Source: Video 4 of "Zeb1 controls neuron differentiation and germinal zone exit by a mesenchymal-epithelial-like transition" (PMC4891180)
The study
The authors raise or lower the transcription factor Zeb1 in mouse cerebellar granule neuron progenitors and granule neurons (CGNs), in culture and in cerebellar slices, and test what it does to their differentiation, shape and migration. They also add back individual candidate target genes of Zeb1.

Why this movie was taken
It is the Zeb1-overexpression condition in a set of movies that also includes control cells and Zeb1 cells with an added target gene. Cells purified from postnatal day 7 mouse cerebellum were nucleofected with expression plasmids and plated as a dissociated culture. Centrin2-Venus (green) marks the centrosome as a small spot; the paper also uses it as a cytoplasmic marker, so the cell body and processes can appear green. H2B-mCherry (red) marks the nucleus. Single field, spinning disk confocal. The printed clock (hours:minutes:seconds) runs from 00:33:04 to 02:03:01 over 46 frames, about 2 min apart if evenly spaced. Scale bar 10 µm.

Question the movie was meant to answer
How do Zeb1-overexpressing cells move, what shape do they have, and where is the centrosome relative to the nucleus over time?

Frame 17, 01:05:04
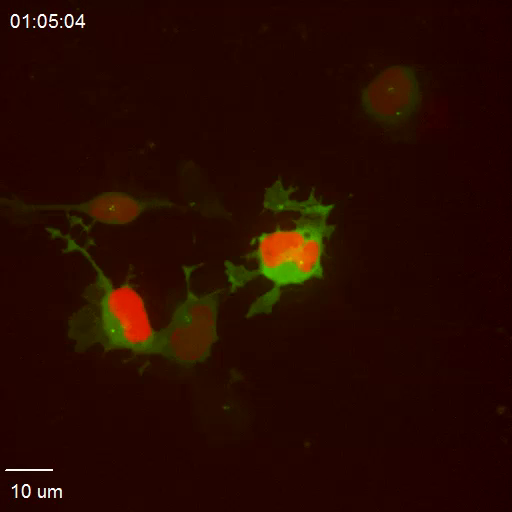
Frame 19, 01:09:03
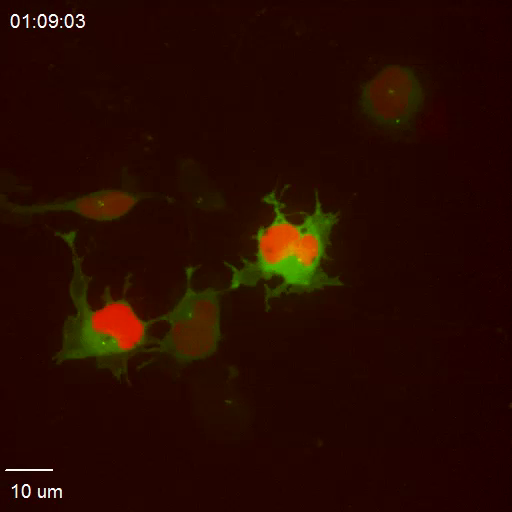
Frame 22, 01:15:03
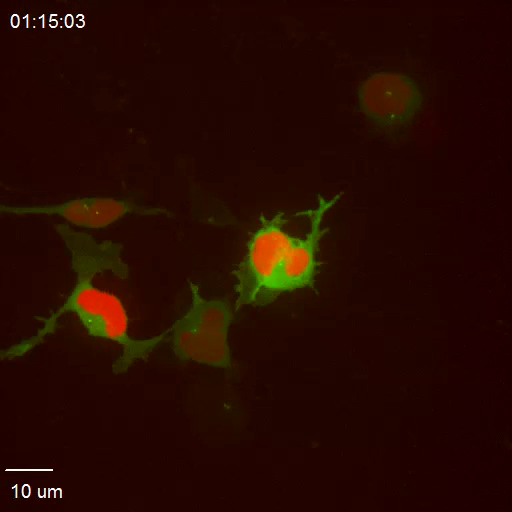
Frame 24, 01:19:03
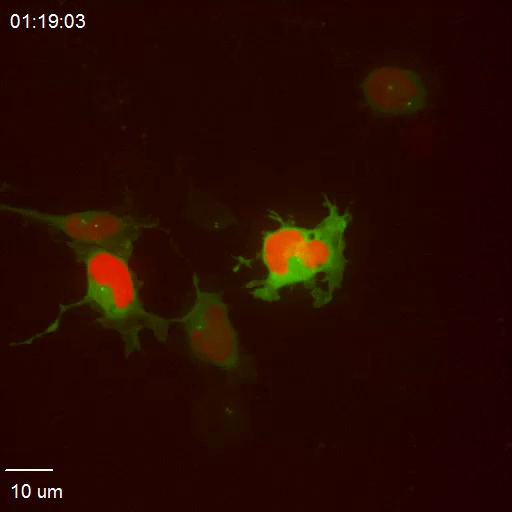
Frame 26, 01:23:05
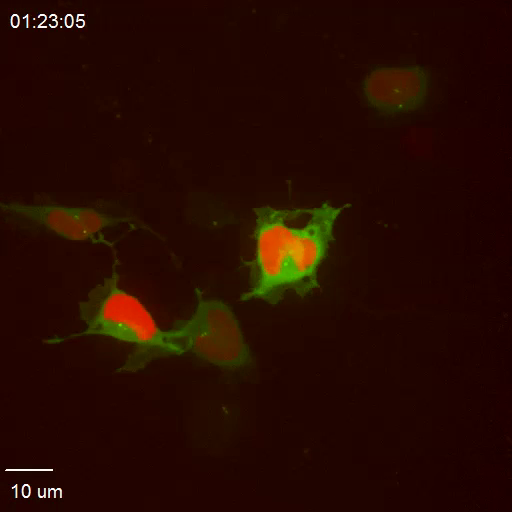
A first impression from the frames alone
Back-and-forth travel with a possible recurrence of roughly 15 min. The central cell shuttles rather than wandering. Its travel or contact toward the spindle cell peaks near 01:19, 01:33-01:35, 01:47 and 02:03, at spacings of about 13-16 min. It swings toward the dim cell near 01:05, 01:23, 01:41 and 01:51-01:53. Two opposed adhesive fronts competing for a limited actin or tension budget could act as a relaxation oscillator (inference). Confined cells of other types are known to oscillate between opposed fronts. Only about four cycles are visible and the spacing is uneven, so periodicity is tentative.

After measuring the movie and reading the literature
A cell shuttles between neighbours, without demonstrated rhythm
One Zeb1-overexpressing cell moves to and fro between two neighbours, following whichever side protrudes, but about four turnarounds do not show a rhythm beyond what an irregular, loosely confined walk would give.

One cell of five tracked goes back and forth. From 0:57 to 2:03 its nucleus covers 80 µm and ends 2.7 µm from its start, mostly along the line between the spindle-shaped and dim cells (SD 3.75 against 2.0 µm). Other cells do not share its steps, so this is not drift. Over the whole movie it nets 17.1 µm: the shuttling is a feature of the chosen window.

A thin sheet opens on one side, the soma follows, and a sheet opens opposite. Areas on the two sides are anticorrelated (r=-0.82). Asymmetry before a step matches the step's direction in 26 of 33 steps and predicts it beyond the previous step (partial r=0.61). The same trade-off holds on the perpendicular axis (-0.67), so it is general protrusion-led movement, partly geometric, and not evidence for two opposed contacts.

The rhythm is not demonstrated. Approaches to the spindle cell are 20, 16, 12 and at least 16 min apart. Autocorrelation lies within the nulls for position and distances (p 0.26-0.86) and asymmetry (p=0.21). Walks with this cell's step size and persistence give median intervals of 14-16 min, and about one in five is as even. Some results lean the other way: one spectral band reaches p=0.03 against two nulls (0.06 against a third), velocity p=0.07-0.09, and a second-order model with a 20-26 min period beats a first-order one. That period is so damped that 2-6% of amplitude remains after one cycle, and a quarter of non-rhythmic persistent walks show the same. Weak rhythms would be missed (42/100).

Why it turns back is untested. The movie has no adhesion, actin, tension or GTPase reporter. Contact with the dim cell is visible in every displayed frame, but the largest steps go both ways (5 of 8 toward the dim cell). Steps depend on distance to the spindle cell (r=0.44), as mild repulsion or any bounded walk would give.

Zero of five other movies (17 tracks) reach 7.9 turns per hour, but this cell is faster; a scale-free count over all frames, 2.6, is ordinary. Nothing can be said about Zeb1.

The paper calls these cells randomly amoeboid, which fits; its culture figures plot no movement. Antiphase competing lamellipodia are known in melanoma, lane reversal in breast cancer cells and reversal in Plexin-B2 mutant granule neurons. What is left as new is the setting.

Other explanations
1. Relaxation oscillator from two adhesive fronts sharing a budget (about 7%). For: antiphase areas; spindle-side peaks near 1:13, 1:29, 1:45, 2:01; the spindle-distance band result; AR2 preferred over AR1. Against: no autocorrelation peak beyond nulls in any signal; strong damping; trade-off not specific to this axis. Mechanism untestable here.
2. Passive pull by bridges (about 8%). For: contact with the dim cell persists; the single largest step is -5.9 µm toward it (1:39). Against: I earlier said the fastest steps are returns to the dim cell; that was too strong: of the 8 largest, 5 are toward the dim cell and 3 toward the spindle cell, including the second largest, +4.5 µm. Protrusion asymmetry precedes steps.
3. Contact repulsion from the spindle cell (about 10%). For: steps are more spindle-directed the farther it is (r=0.44) and the closest turns are at 9.2 and 11.4 µm centre to centre. Against: 2 of 4 completed turns there occur at 15-16 µm; steps do not depend on dim-cell distance (r=-0.10). Any bounded walk would also give the 0.44.
4. Drift, focus or spliced frames: rejected.

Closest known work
PMC5436877 (opened), nearest: melanoma cells with competing lamellipodia at opposite ends, persistent, random or oscillating out of phase. Same: antiphase protrusion. Differs: patterned fibronectin posts, no neighbours. Left as new: only the setting, one Zeb1-condition granule cell between two neighbours.
PMC7153896 (opened): quasi-periodic reversal of MDA-MB-231 cells on 120-270 µm lanes; none on 70 µm lanes. Differs: imposed ends, frames every 10 min.
PMC8211449 (opened): Plxnb2-mutant granule neurons reverse direction one or more times in explants. Same cell type; different gene, no rhythm reported in the passages read.
PMC4891180 (source, opened): random amoeboid movement.
PMC4552721 (listed, not opened): contact inhibition in neural crest.

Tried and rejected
Rhythm in position, distances, velocity and asymmetry: suggestive single results only. Axis specificity: came out against (perpendicular axis also coupled). Turn rate as a distinguishing feature: weakened by the scale-free criterion. 'Fastest steps are recoils to the dim cell': corrected (5 of 8). Drift: rejected. Video 7 has no scale bar, so the main movie's scale was assumed. Other-movie tracks were automatic and not checked frame by frame.

